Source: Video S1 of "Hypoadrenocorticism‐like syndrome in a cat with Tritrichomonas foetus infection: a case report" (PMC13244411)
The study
The authors describe one client-owned cat, an entire female Maine Coon aged 1 year and 6 months from a multi-cat household, with at least 4 months of diarrhoea, weight loss and abnormal blood sodium and potassium. They report the diagnostic work-up, treatment and follow-up.

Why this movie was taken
It is part of the faecal examination, which included flotation and direct microscopy of fresh faeces to look for intestinal parasites. Faecal material was placed on a slide with saline solution and viewed under a light microscope. No stain or fluorescent marker is mentioned for this smear, so colours and brightness are not specific labels. It is a single panel with a dark strip along the left edge. The related still figure is given as 100× magnification; the movie's own magnification is not stated. There is no scale bar or printed clock, and the frame interval and real duration are not given (372 frames). Faecal debris may be in view.

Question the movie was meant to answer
What is present in the fresh smear, what do any bodies look like in shape and outline, and does anything move, and how?

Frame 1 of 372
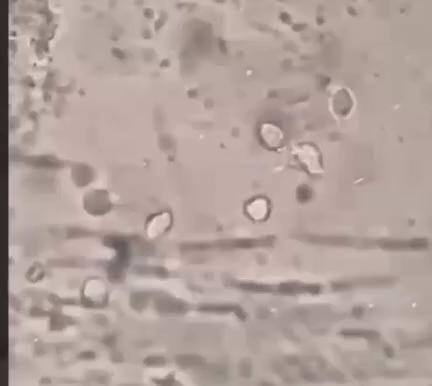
This smear samples the contents of the cat's bowel: undigested residue, the bacteria and yeasts that live there, shed host cells and perhaps parasites, all suspended in saline. Fresh, unfixed material matters because a flagellated protozoan can be recognised by how it swims, and that is lost once the cell dies or dries. In other cats with chronic diarrhoea, especially young ones in multi-cat homes, *Tritrichomonas foetus* (rolling and jerky, with an undulating membrane) and *Giardia* (steadier, "falling leaf" gliding) are the main flagellates to separate. Chronic diarrhoea can also drain sodium and disturb potassium, so a gut parasite could matter to the blood results, though this smear cannot test that.

At this moment several rounded to pear-shaped bodies of similar size lie scattered in the fluid, with highly refractile interiors and dark outlines. One has a ragged, pointed outline with fine irregularities along its edge, which could be a flagellate with a membrane or flagella, or simply a distorted cell or debris. An oval body nearby has a grey interior inside a bright rim. Jointed rods, perhaps fungal or bacterial filaments or plant fibre, and many small grains surround them. Flagella, nuclei and motility cannot be established from one frame, so identity remains open.

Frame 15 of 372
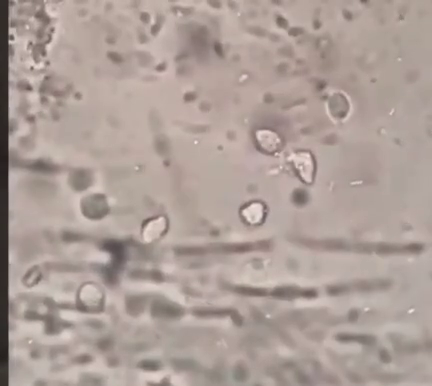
The ragged body is probably a living flagellate working in place. Within the first eight frames a small point splits off from its trailing tip, runs up the outer margin to the shoulder facing away from the rods, and merges there, leaving a smoother wedge with one pointed end. The cell barely moves relative to its neighbours meanwhile, and the whole field shifts slightly together. Passive drift should not carry a projection along a cell's edge, so debris is unlikely; a wave running along a membrane at the edge would do it, and so could a soft cell rolling. Fine bright flecks at its blunt side could be flagella or adhering bacteria. It may be tethered there, since it works without progressing.

The adjacent refractile cell also changes from rounded to lemon-shaped, perhaps by turning or flexing. The grey-centred oval holds still, but it tapers to a short, faint stub at one end, so it need not be a yeast or cyst. The jointed rods keep their form as passive material. Reshaping in place looks more trichomonad-like than the rigid body of *Giardia*, but one moving point is not yet proof of an undulating membrane, and no flagellum is resolved.

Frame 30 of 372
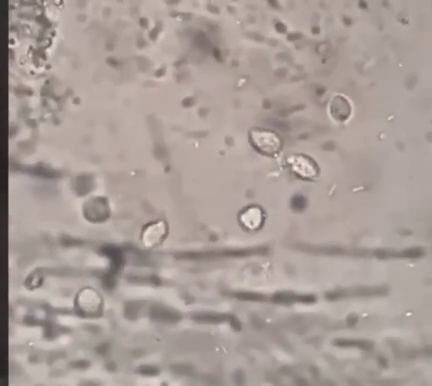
The two neighbouring cells are both active, and each seems anchored at the end facing the other, where bright flecks lie between them. The ragged cell changes from a wedge to a granular spindle early in the interval, its free tip swinging outward while the blunt end stays put, and then largely holds that pose. Its neighbour lengthens into a lemon shape with its point directed away from the flecks. Pivoting or rolling about a fixed end fits flagellates beating while snagged on shared mucus or bacteria. Recently divided daughters still joined would also fit, but no division has been seen.

The two other bright cells nearer the rods barely change shape, so activity is uneven; they may be rounded, dying flagellates or another kind of cell. The tapered, changeable outlines keep a trichomonad plausible and fit less well with *Giardia*'s rigid body, but neither flagella nor an undulating membrane is resolved, and there is still no forward swimming.

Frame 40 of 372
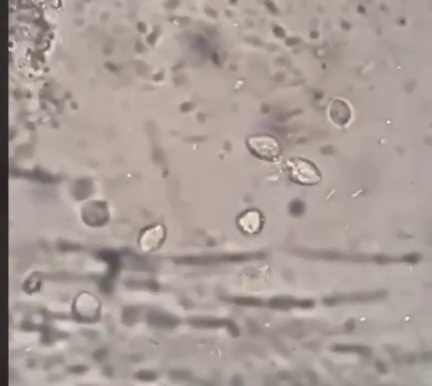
The two neighbouring cells keep flexing gently in place, and neither swims. The granular cell draws its free end out into a sharper tip by mid-interval and ends as a more even, lemon-like spindle. Its partner becomes slightly slimmer and tilts a little. The bright flecks stay between their facing ends, which fits a shared attachment, although two cells lying side by side on the slide could look the same. All the cells shift slightly together with the rods and grains, so that displacement is passive drift of the field.

The change in outline probably comes from a pliable cell rolling or bending, which still suits a trichomonad better than rigid *Giardia*. The reshaping is small, though, and shows neither a flagellar beat nor an undulating membrane. The two bright cells nearer the rods, the grey-centred oval and the other rounded bodies hold their form; this stillness could mean cysts, yeast, host cells or inactive protozoa, and cannot separate them.

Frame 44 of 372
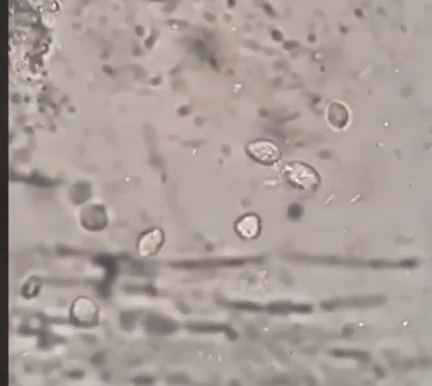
The granular cell is still the only one clearly working, and its movement is concentrated at the free end. The pointed tip bends toward the rods over the first two or three frames, and a pale, thin flap with a small hooked point then lies on the rod-facing margin instead of at the tip, while the body broadens from a spindle into a fuller oval. The end facing its partner stays put beside the bright flecks. A point that shifts from the tip onto one side fits a thin edge or membrane sweeping along the cell, or a pliable cell rolling about a held end. A trichomonad would do either more readily than *Giardia*, but a flagellum is not resolved.

The partner keeps its lemon shape almost unchanged, so the two cells are not moving in step, which gives no support to their being joined daughters. The cells near the rods and the grey oval shift only with the whole field. A very faint thread seems to extend from the tip of the lemon-shaped cell beside the rods; it could be a flagellum or a strand of debris, and it shows no clear beat.

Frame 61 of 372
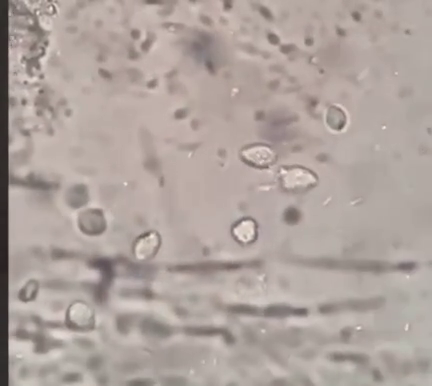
A small projection travels along the edge of the granular cell, which strengthens the case that it is alive and powered from within. The flap on its rod-facing margin first flattens away, and the body is drawn out to a sharp outer point that holds for about eight frames. The tip then turns clear and blunt, and over the next four or five frames a fine spike moves from near the tip back along the rod-facing margin to mid-body, making that side ragged, before the cell ends as a broad wedge with a short point. A projection that moves along an edge, after a similar one moments before, is hard to get from drifting debris. It is what a crest on an undulating membrane would look like, though a circulating bleb of the cell surface remains possible.

The partner changes more slowly, becoming slimmer and swinging slightly into line, its point still facing away. Neither cell swims off. A trichomonad is clearly likelier than *Giardia*, but no flagellum is resolved. The faint thread on the cell beside the rods is no longer traceable, so it cannot be counted as a flagellum. That cell, the rounded bodies and the rods otherwise only drift with the field.

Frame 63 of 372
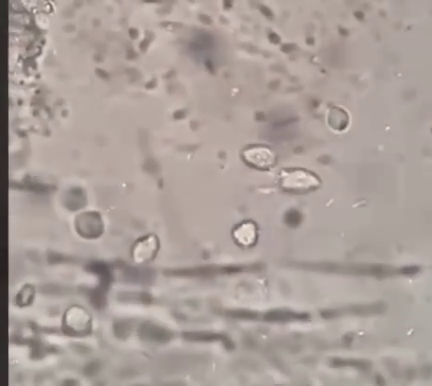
The granular cell draws itself out again after the spike has passed along its edge. Over two frames its broad, ragged wedge becomes a smoother, slimmer spindle with a sharp outer point, while the inner end stays beside the bright flecks. The length gained at the free end comes with a narrower body, as expected if a soft cell stretches or rolls to show a thinner profile. The loss of the ragged side as the spike fades suggests that the raggedness belongs to the cell's moving edge, perhaps a membrane, rather than to attached debris.

The partner barely changes, again out of step with its neighbour. The cell beside the rods and the rounded bodies keep their outlines; the field spreads slightly outward as a whole, probably from a small change in magnification, so their displacement is not swimming. A pliable, trichomonad-like flagellate remains the better fit, still unproven.

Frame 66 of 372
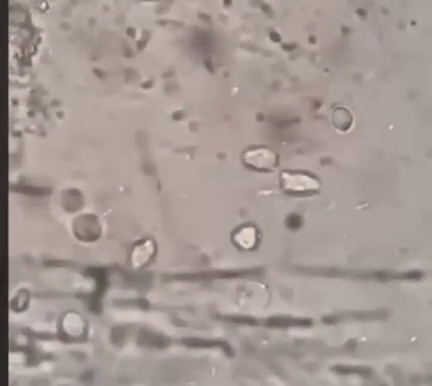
The granular cell holds its spindle pose with its inner end beside its partner, then appears blunter at the outer tip and squarer at the inner end in the last frame. Its partner likewise loses some of its lemon shape, becoming a stouter wedge. Both could be soft cells rolling or relaxing, but the change arrives just as the whole picture refreshes and the passive rods and grey oval also change, so it is weak evidence for a new movement. This differs from the earlier spike, which moved over several frames while the passive bodies held still.

Among the rods, a pale, thin-walled round body with a few inner granules is now clearer. It could be a swollen or dying cell, a cyst or a vacuole. The cells near the rods and the paired grey spheres only drift with the field, which again spreads slightly outward. No cell swims and no flagellum is resolved, so a trichomonad remains likely but unproven.

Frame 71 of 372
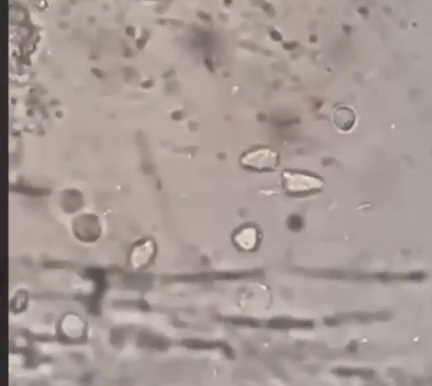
The two neighbouring cells are still flexing in place, and this time the partner contributes clearly. Its stout wedge is drawn out over a few frames into a more pointed free end, while the end facing the granular cell becomes slightly uneven. The granular cell also tapers a little toward its own outer tip, keeping its squared inner end beside its partner. The sharpening is gradual, and the nearby passive bodies keep their shape, so a soft cell rolling or bending is a better explanation than image refresh alone, though the change is small.

The cells near the rods, the grey-centred oval and the pale, granule-containing round body show no reshaping; they move only with a slight outward spread of the whole field. Both active cells keep their places, so there is still no swimming. This pliability remains compatible with a trichomonad, but without a resolved flagellum or undulating membrane it does not identify one.

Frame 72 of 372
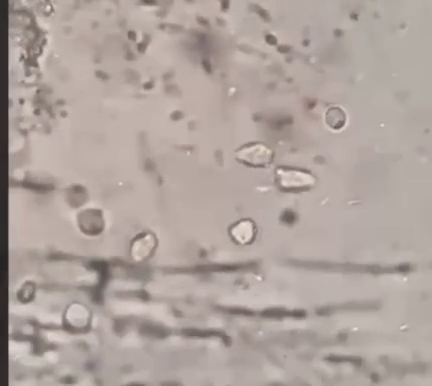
The system gives no reliable news in this single step, because the whole picture jumps at once: the field contracts by about 4%, and every body, living or not, changes its edge and contrast together. The partner's free end looks sharper and its body slimmer, while the granular cell's outer tip looks blunter with its inner end still beside its partner. Opposite changes would suit two soft cells moving independently, but the larger of the paired grey spheres also sharpens its already squared corner, so outline changes of this size can come from refocusing or a picture refresh.

The rim of the pale, granule-containing round body among the rods has faded, leaving only a few grains and a bright spot near its place. It has probably slipped out of focus, and lysis cannot be claimed from one step. The cells near the rods keep their places relative to them. No cell swims, and the trichomonad reading is neither strengthened nor weakened.

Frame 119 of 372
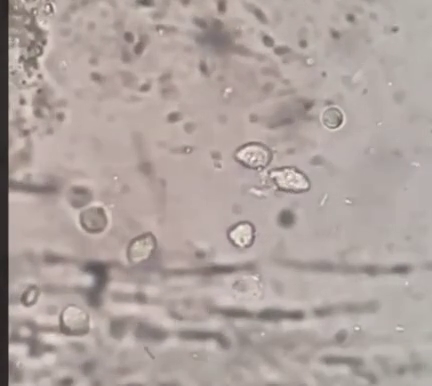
Both neighbouring cells now pass small points along their edges while staying in place. In the granular cell the blunt tip throws out a spike that slides along the rod-facing margin within about four frames at the start of the interval, and a second, weaker notch follows about fourteen frames later. The partner fills out gradually from a slim lemon into a broad dome. Midway its outward point is displaced to the shoulder away from the rods within two or three frames, and a new point forms at the old place. The granular cell then lengthens and ends with a short outer point and small bumps on the margin away from the rods. The nearby passive bodies show no such moving points, so focus, which also shifts midway, does not explain them. Membrane crests on two trichomonads would.

Granules now show inside both cells, and a beaded strand links the bright flecks to their facing ends. It is probably mucus or adhering bacteria holding them in place; it shows no beat.

The pale, granule-containing round body returns among the rods and persists, so its earlier loss was an imaging effect, not lysis. No flagellum is resolved, and blebbing on a deteriorating cell could also make moving bumps.

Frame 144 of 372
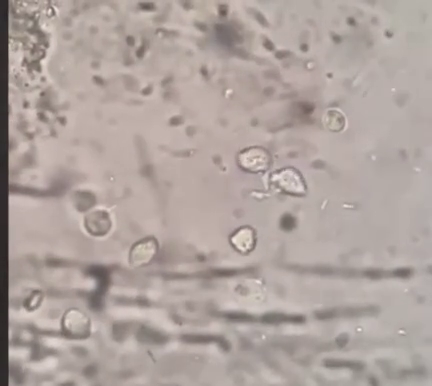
The edges of the two neighbouring cells keep moving while the cells stay put, and neither swims. The partner is a blunt oval for most of the interval; near the end its outer edge turns square for two or three frames as a corner moves from the outer end to the shoulder away from the rods, and the oval then returns. The granular cell carries small bumps back along the same-facing margin, its spindle becomes a lopsided wedge with the tip toward one corner, and a forked outer end shows briefly just before the close. Its inner end stays beside the bright strand. Crests running along a membrane at the margin of held cells would explain this. The last few frames also round off the squared sphere of the grey pair a little, so part of the final smoothing is focus or image refresh.

The grey-centred oval now shows inner granules within a thin rim, so its uniform grey centre was partly a focus effect and does not identify it as a cyst or yeast. A short, fine thread stays beside the larger sphere without a clear beat; it could be an adhering bacterium, debris or a still flagellum. A trichomonad is the better fit, but no flagellum is resolved.

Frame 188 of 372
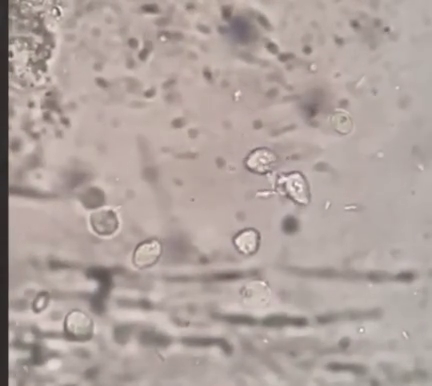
Waves of reshaping now run repeatedly along the margins of both neighbouring cells. In the granular cell a small pointed lobe appears beside the free tip, travels up the outer margin away from the rods over about five frames, becomes a corner at the shoulder and fades there. This happens three times, beginning roughly eleven frames apart, so the cell is in turn wedge-shaped, fork-tipped and three-cornered. The granules in the middle of the cell stay almost in place as the lobe passes, which argues for a moving edge rather than a rolling body. The partner does the same early and again late: its outward point is displaced to the shoulder, leaves the cell rounded, and later forms again.

The nearby cells by the rods show no travelling lobe, so focus cannot be the cause. A crest on a trichomonad's undulating membrane fits best: that membrane is carried by the recurrent flagellum along the cell body (PMC8630684). Circulating blebs on an amoeboid or dying cell are the main alternative, because neither cell swims.

The fleck by the strand resembles the short rods lying free in the fluid, favouring adhering bacteria over flagella there. The thread on the larger sphere shows no beat. The grey-centred oval turns paler with one clear inclusion, and the cell beside the rods looks rounder, both probably from a focus change.

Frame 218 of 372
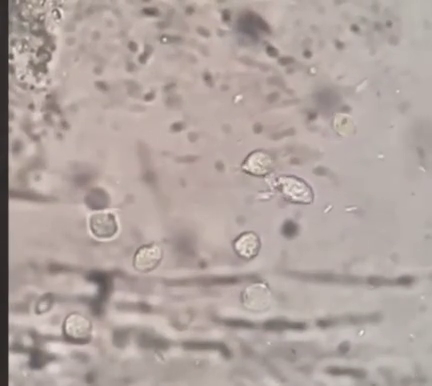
The partner's pointed end now cycles regularly: the point forms on its outer side, slides toward the shoulder away from the rods, disappears, and forms again, about every seven to nine frames through most of the interval. Its body and granules stay almost in place, so the edge rather than the whole cell is moving. This is the rhythm expected of a beating membrane or flagellum at the margin.

The granular cell makes a larger swing about its inner end. It first lengthens with its tip pointing steeply toward the rods, then shortens to a rounded, ragged form as its outer corner retreats, and finally stretches into a spindle leaning outward. The inner end stays beside the bright strand throughout, so the cell may be working against an anchor. A repeated swing with reversal suits a held flagellate better than a crawling leukocyte, whose pseudopods would usually advance by flowing, though without a known frame rate the speed cannot be used to decide.

The forked bright lines at the granular cell's inner end could be anterior flagella, bacteria or mucus; they show no beat. The late rounding of the cell above the rods and the smoother pale body coincide with a focus change.

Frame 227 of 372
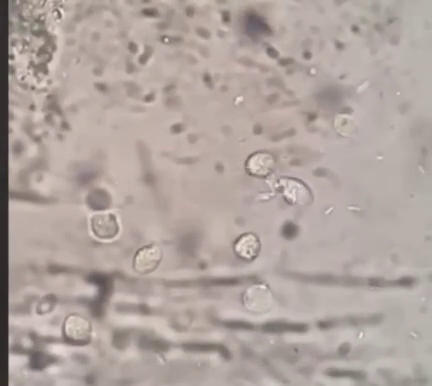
The free margin of the granular cell becomes a thin, clear flap while the inner end stays held. The cell keeps its outward spindle for several frames, then the sharp tip blunts and a faint point slips to the rod-facing side. By the last two frames a smooth, clear zone bounded by a fine outline fills the free end, with the granules confined toward the inner half. This builds over a few frames while the speckled cell above the rods barely changes, so refresh alone is unlikely. Similar clear tips came just before the travelling flap and spike early in the movie, so a membrane sweeping into view fits. A blunt pseudopod, from which cortical actin excludes granules, could look the same.

The partner's outward point slides to the shoulder and vanishes twice, about six or seven frames apart, continuing its cycle; it happens to be nearly round at the end. The forked lines at the granular cell's held end keep their layout with no visible beat, so they give little support for active anterior flagella.

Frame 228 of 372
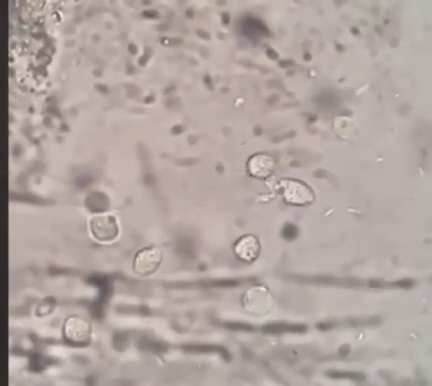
The granular cell has lost the smooth, clear zone at its free end in a single step: its outline is now continuous and dark, granules reach almost to the tip, and the body lies more nearly crosswise, with a short point directed away from the strand. The other cells change no more than usual in this step, so the event belongs to this cell rather than to a refresh of the picture. A pseudopod would normally refill gradually as granules flow forward. So abrupt a loss better fits a thin flap or membrane edge passing out of view, or the tip tilting back, although an amoeboid cell is not excluded.

The inner end remains beside the forked lines, which keep their layout and show no beat. The partner is at most slightly rounder. The squared sphere, the cells near the rods and the speckled cell keep their form and only shift slightly with the field. No cell swims, and a held flagellate remains the better fit, unproven.

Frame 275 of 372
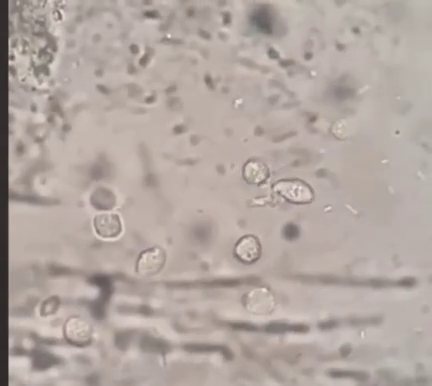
The two neighbouring cells keep working their free ends, and the partner then shifts position. The granular cell first leans into a slim, oblique shape, swings back outward within a few frames, and broadens gradually, ending as a smooth, blunt oval whose taper now lies at the strand. Its pointed outer end is therefore not a fixed feature. That suits a soft cell rolling or a thin edge moving out of profile, though slow amoeboid reshaping remains possible.

The partner's point continues to form and slide to the shoulder early in the interval, and again near the middle and later, but less often than before; it is round by the end. In the last dozen or so frames the whole partner moves toward the rods, part of a total shift of about a third of its length over the interval, while the nearby speckled cell hardly moves. It stays about as far from the granular cell as before. The strand loses its upper fork and lies more compactly, so slackening mucus or gentle flow could have let the partner move; no flagellar beat is visible in the strand. The cells near the rods keep their form, and no cell swims freely.

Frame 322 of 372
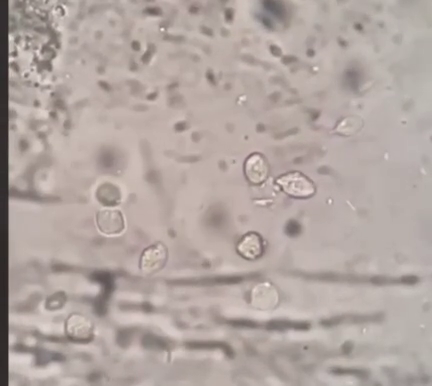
The granular cell resumes moving points along its margin, and its partner settles into a new shape. The granular cell forms a sharp outer point early, blunts, then points again; late in the interval a bump runs from the free end along the margin away from the rods, leaving a broad spindle with an uneven upper edge and a narrow inner end. The partner stretches from a circle into an upright oval, mostly in the first half of the interval, and then holds it, with no more sliding of a point. It may have turned to present another side.

The pale, formerly grey-centred cell beyond the pair gradually becomes a teardrop with a fine tail. It already showed a tapered end with a faint stub in the opening frames, so turning or refocusing may simply have brought this end back into view. A tapered body with a tail suits a trichomonad, in which the axostyle tip projects behind (PMC4364588), but a drawn-out leukocyte or an attached thread would look similar. The cells near the rods change little beyond what a focus change explains, and the squared sphere keeps its form. The strand now includes a separate rod, favouring bacteria or debris there. No cell swims, and no flagellar beat is resolved.

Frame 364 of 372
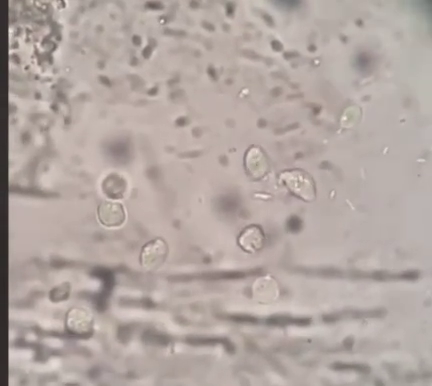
The granular cell keeps sending lobes along its margin while holding its place. Twice, early and near mid-interval, its outer end splits and a corner moves over several frames from the free tip along the margin away from the rods, ending as a raised shoulder that subsides. The cell then leans its outer point more steeply toward the rods and broadens into a lopsided wedge, its narrow inner end still beside its partner. Repetition in the same direction along the same edge is better explained by a membrane wave than by random flexing.

The pale cell beyond the pair slowly rotates from a sideways teardrop to a more upright oval, and its fine tail turns with it. The tail is therefore probably part of the cell or firmly attached, as an axostyle tip would be, although a drawn-out leukocyte or trailing thread could look similar and local flow could turn the cell.

The partner stays oval at first, then tilts and becomes more angular in the last third. The cells near the rods scarcely reshape. The rod beside the pair lies separate and unbending, as a bacterium would, with only faint material left at the facing ends. The pair still stays together, so that rod is not what holds it. No cell swims, and no flagellum is resolved.

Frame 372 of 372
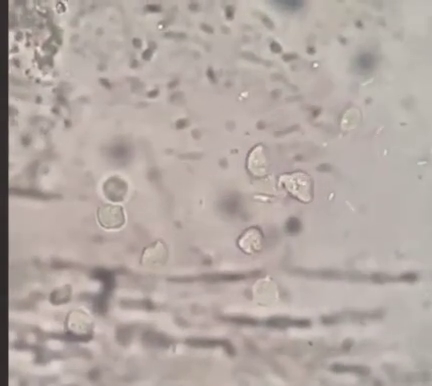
The granular cell makes one last convincing active change. Its slim, slanted body blunts over several frames, and in the final three or four its outer end squares off as a corner moves to the shoulder away from the rods, leaving a three-cornered wedge with the narrow inner end still near its partner. This repeats the moving lobe seen before along the same margin.

The other changes come in one step and then hold: the partner becomes a half-moon, the oval cell above the rods becomes a notched dome, and granules fade from that cell and from the pale round body. Unrelated cells would hardly collapse together, so picture refresh or focus is likelier than lysis.

Across the movie, at least two cells pass small lobes along one edge, again and again, while their granules barely move and neither swims. An undulating membrane on a held or sluggish trichomonad explains this best. *Giardia* has no such membrane and fits poorly; a cell with circulating surface blebs is the main alternative. Individual flagella and free swimming are not resolved, and microscopy cannot reliably separate *Tritrichomonas foetus* from *Pentatrichomonas hominis*, so PCR would be needed (PMC4364588).

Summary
This smear holds bowel bacteria, filament-like rods, debris and soft rounded to pear-shaped cells in saline. Two neighbouring cells are clearly active. At frame 1 one of them, the granular cell, has a ragged outline; within eight frames a small point runs from its tip up its outer margin. Similar spikes or lobes travel along its edge at 42–45, 57–60, 73–76, 156–159, 167–172, 178–181, 323–326 and 339–344, each lasting about four to six frames. Its partner does the same: its outward point slides to the shoulder, vanishes and re-forms, for example at 106–109, 138–141 and 176–179, then about every seven to nine frames between about 194 and 233. Where it can be followed, the granules inside both cells stay almost in place as the lobe passes, and neighbouring cells show no such movement. The granular cell also swings about its inner end (189–218, 228–275). Neither cell swims away; the partner shifts by only about a third of its length by 275. Whole-picture steps at 66, 72 and 365 change unrelated bodies together and are not biology. Only frame numbers are available, so the true beat rate is unknown.

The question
The movie shows granular, round, lemon-, pear- and wedge-shaped cells among rods and grains, and at least two of them move. The movement is a small lobe travelling repeatedly along one margin, plus swinging in place, with no progressive swimming. A crest on an undulating membrane explains this best, so a held or sluggish trichomonad is the most likely reading; *Giardia* lacks such a membrane and fits poorly. Circulating blebs on an amoeboid or dying cell are the main alternative. A pale cell with a tapered, tailed end (1–30, 315–364) also fits a trichomonad with a projecting axostyle, but does not prove it. Individual flagella are not resolved; the forked lines at the granular cell's inner end show no beat. Species cannot be named from the movie: *Tritrichomonas foetus* and *Pentatrichomonas hominis* cannot be reliably separated by microscopy (PMC4364588), so PCR is needed.

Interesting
1. The granular cell's lobe runs along the margin away from the rods in frames 4–8, along the rod-facing margin at 42–76, and along the first side again from about 112. The cell may have rolled about its long axis, bringing one membrane to different sides. I am confident of the travelling lobes and only moderately of the rolling. Phase-contrast video at high magnification and known frame rate would test it and give the beat rate.

2. The pale tailed cell looks like a grey oval at frame 1, a round body at 107 and a teardrop at 322. Focus accounts for much of this. It could be a still trophozoite or another stage: drop-shaped trichomonad pseudocysts have been reported in refrigerated faeces from a Maine Coon with *T. foetus* (PMC6005279). Confidence is low. A focus series and Giemsa stain on the same smear would help.

3. The pair stays together although the material between their facing ends thins and a bright rod there comes to lie separate (119, 227, 322–372). Mucus, bacteria or contact with the slide could hold them; bacterial uptake is not visible. Gentle flow of saline past the pair would show whether they are attached, and bacterial FISH combined with a *T. foetus* probe would show whether the rods lie on or inside the cells.

